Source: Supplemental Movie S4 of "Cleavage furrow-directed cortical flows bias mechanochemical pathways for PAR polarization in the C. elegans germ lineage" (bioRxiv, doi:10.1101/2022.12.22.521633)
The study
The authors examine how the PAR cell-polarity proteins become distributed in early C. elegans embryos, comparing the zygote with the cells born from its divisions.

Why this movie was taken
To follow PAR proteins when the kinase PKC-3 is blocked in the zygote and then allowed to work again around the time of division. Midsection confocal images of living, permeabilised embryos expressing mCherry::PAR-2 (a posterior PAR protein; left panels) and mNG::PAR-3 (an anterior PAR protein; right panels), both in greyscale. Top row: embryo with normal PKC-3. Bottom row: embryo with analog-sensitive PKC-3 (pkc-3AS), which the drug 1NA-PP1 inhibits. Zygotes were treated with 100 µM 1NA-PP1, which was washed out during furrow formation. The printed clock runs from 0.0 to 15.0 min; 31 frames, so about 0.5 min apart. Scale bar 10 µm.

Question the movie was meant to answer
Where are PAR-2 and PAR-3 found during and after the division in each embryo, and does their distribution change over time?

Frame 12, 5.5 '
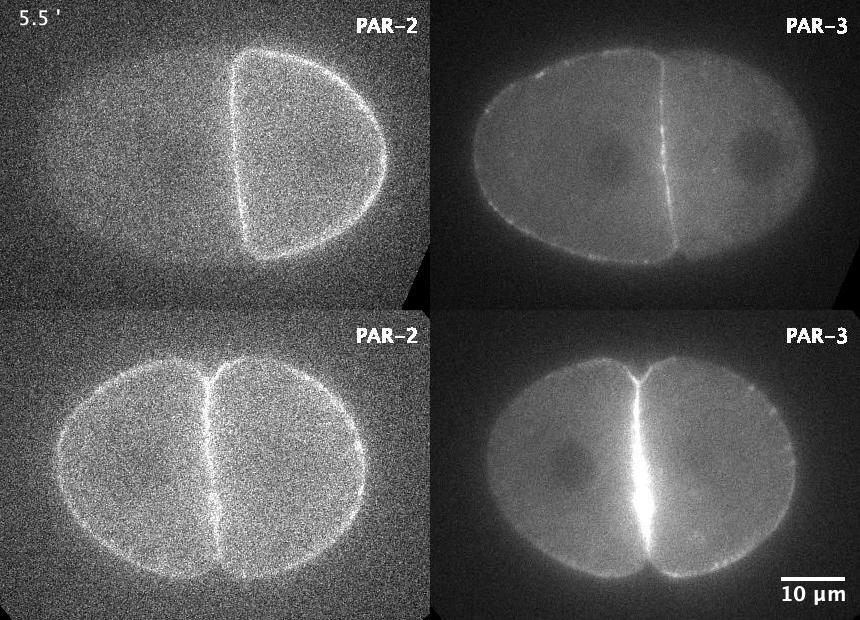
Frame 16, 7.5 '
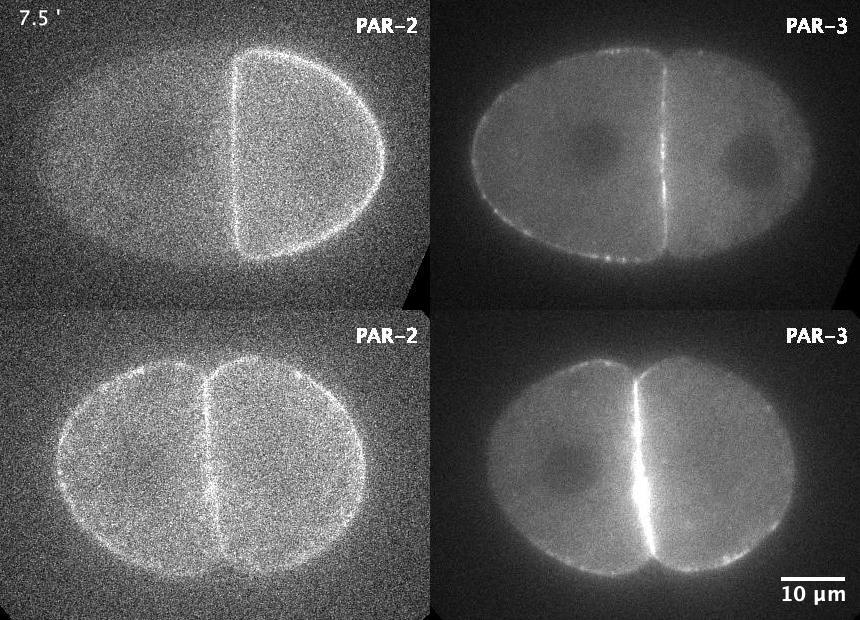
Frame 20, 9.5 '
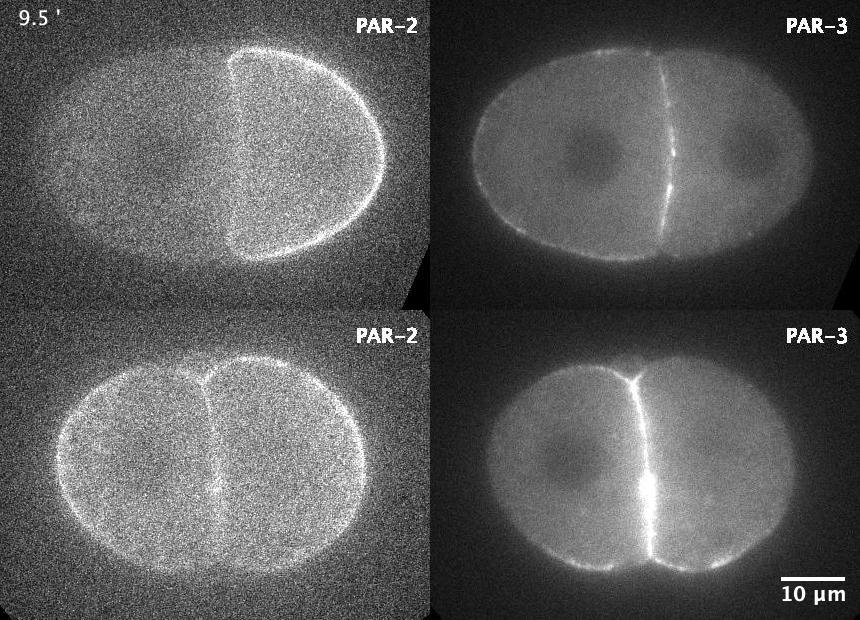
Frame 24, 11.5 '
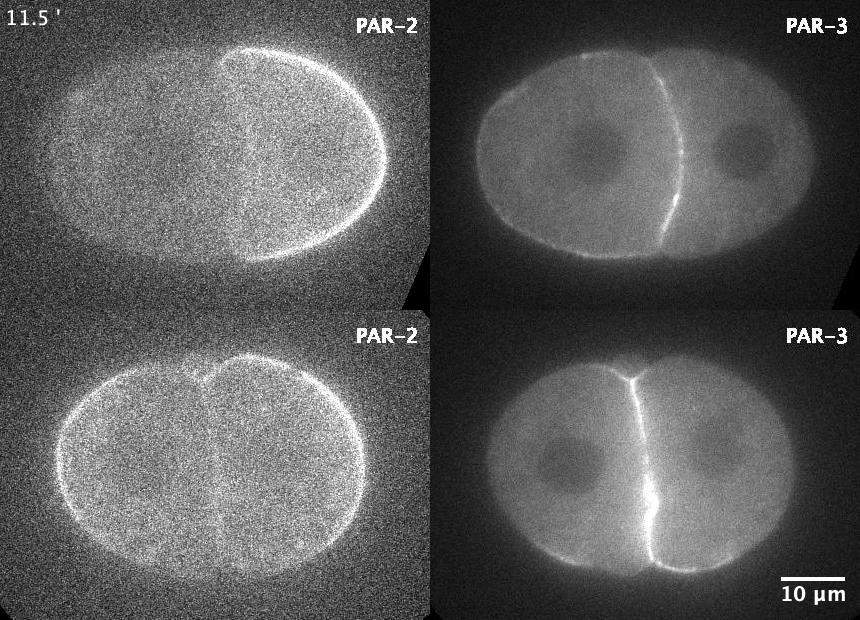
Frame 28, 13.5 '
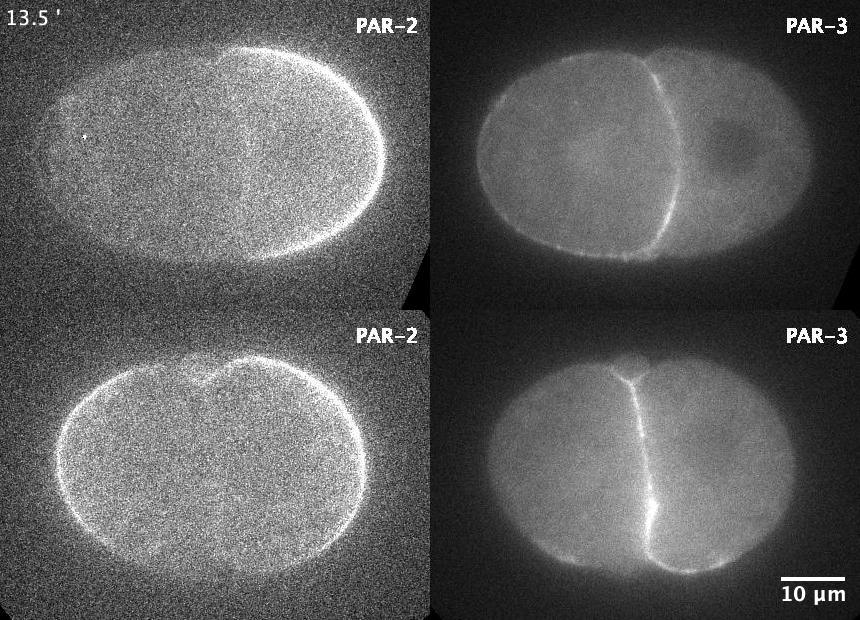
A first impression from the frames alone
The new PAR-2 crescents tilt away from the heavier inherited PAR-3 deposit. Seen: the two furrow arms do not contribute equally. The arm opposite the polar body leaves a thick PAR-3 patch that stays off-centre on the contact to the end. In late frames the outer cortex of both daughters near that end is poor in PAR-2 and carries PAR-3 on the flanks, while PAR-2 is strong toward the other side, reaching close to the contact in the presumed posterior daughter. Inference: the amount of PAR-3 delivered by each furrow arm may set the angle of the daughters' axes, so the cue would be graded and not just contact versus no contact.

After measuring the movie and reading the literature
One daughter's PAR-2 crescent tilts off axis
In one worm embryo made to divide symmetrically, the PAR-2 crescent of one of its two daughter cells visibly swings away from the side where PAR-3 remained, while the sister's lopsidedness was there from birth, and the cause was not tested.

What could not be tested comes first. The claim that furrow-arm dose sets the daughters' axes needs many symmetrised embryos, unclipped data, z-stacks and a biased furrow. The movies offer one such embryo, in one section, with clipped contact signal. Cause is untested.

The authors block PKC-3 in the zygote so that it divides symmetrically, then wash out the drug. Both daughters push PAR-2 away from the contact. The first reader saw both crescents tilt away from the heavier PAR-3.

A tilt develops in one of the two daughters. The right cell began with equal PAR-2 on its flanks (24.9 and 26.3) and ended with 54.7 above and 5.3 below, a swing of about 35°. The left cell was lopsided from the first frames (38.7 and 20.5), and its crescent centre did not move.

The proposed cause cannot be decided. Direct sums give nearly equal arms just after closure, 0.79-1.02 lower to upper, but the lower arm is more clipped. An unclipped halo estimate reaches 1.28-1.39 at frames 10-14, before the tilt. The off-centre patch itself is real.

In the right cell, PAR-3 lying on the outer lower flank matches where PAR-2 is later lost (r = -0.96; -0.64 to -0.94 with other windows). This suggests local exclusion of PAR-2. The same test fails for the left daughter's top-bottom difference (+0.23) and for P1 in Movie S1 (-0.11, equal flank PAR-6). It therefore holds in one of three usable cells, and I put it at 35% for the right daughter alone. Rotation or late flow is not excluded.

Movie S1 agrees in direction but weakly: its PAR-6 patch lies toward the top and the PAR-2 top/bottom ratio falls from 0.98 to about 0.86, though the two contact halves hold equal PAR-6. The wild-type embryo in S4 goes against the idea: bottom-heavy contact PAR-3 but no lasting PAR-2 tilt when the outline is traced.

The paper reports the off-centre PAR-3 (Fig 5D) and shows what appears to be this embryo, flipped, in Fig 6A. It does not mention or measure a tilt. The nearest result is the paper's own claim that furrow-delivered PAR-3 orients PAR-2; later work repeats the principle. What is left as new is one measured swing in one cell: a small case of a known kind, with no support yet for a graded dose effect.

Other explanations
1. The contact deposit (arm dose or patch position) sets the angle. For: sign fits in the right daughter and in S1 by patch position; the halo estimate permits an early lower excess of up to 1.4. Against: direct sums near equal at closure; S1 halves equal; wild-type S4 has unequal contact PAR-3 without lasting tilt; the two daughters share one contact but only one changes angle. Clipping and the unresolved two membrane faces prevent rejection. 20%.

2. Inherited or optical asymmetry. For: left daughter lopsided from frame 1. Against: the right starts equal. 60% for the left daughter, 10% for the right.

3. Rotation, 3D tilt or late cortical flow. For: single midsection, embryos mounted on 18.8 µm beads; contact becomes bent; the paper measures late flows in P1 after about 7 min (Fig 1G). Against: flank PAR-3 spots stay at about 40-85° with no bulk sliding; edge slope falls 23-37% on all four flanks, not only below. Not excluded without z-stacks. 25% for the right daughter.

4. Nucleus or centrosome position. My nuclear positions in the right cell were too noisy. 5%.

5. Polar body distorting the top end, or another cause. 5%.

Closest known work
Nearest: the source, 10.1101/2022.12.22.521633 (opened): same cue (furrow-delivered PAR-3 biases PAR-2 away from the contact) and same off-centre deposit. Left as new: one measured 35° swing in one daughter, not related there to PAR-3 position.
PMC13170641 (Sci Adv 2026; passages opened): newborn P cells are in a low-feedback state in which furrow-enriched aPARs induce and orient PAR-2. Same principle; no tilt or arm imbalance in passages read.
PMC10709429 (passages opened): obstructed ring-directed flow gives asymmetric ring closure; a route to unequal arms, nothing on daughter PAR angle in passages read.
PMC6776615 (passages opened): PAR-3 differentially retained at contacts in later blastomeres. It cites Singh and Pohl 2014 (asymmetric midbody position, rotational flow and dorsoventral axis), which I could not open and which may be closer than any of these.
PMC11383301 (passages opened): PKC-3-dependent PAR-3 recruitment feedback in the zygote; could explain lasting patches, not tilt.

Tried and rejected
My first claim that the wild-type S4 embryo supports the tilt: it came from fixed-centre rays; a traced outline does not show it, so it is withdrawn. My first timing argument that the lower excess appears only after the tilt: the direct sum says so, but the halo reaches 1.28-1.39 at frames 10-14, before the tilt, so it is withdrawn. Flank PAR-3 as a general predictor: fails in the left daughter and S1. Early PAR-2 pattern as predictor of the right daughter's late tilt: top-minus-bottom r between -0.23 and 0.22. Defocus of the bottom edge alone: slopes fall on all flanks. Outline noise: a second peak measure changed r by at most 0.04. Nuclear position: unreliable. Left-daughter degrees were unstable (15±9 to 50±14), so its arc centre of mass was used. Needed but impossible here: z-stacks, several pkc-3AS embryos, unclipped data, separated membrane faces, biased furrow.

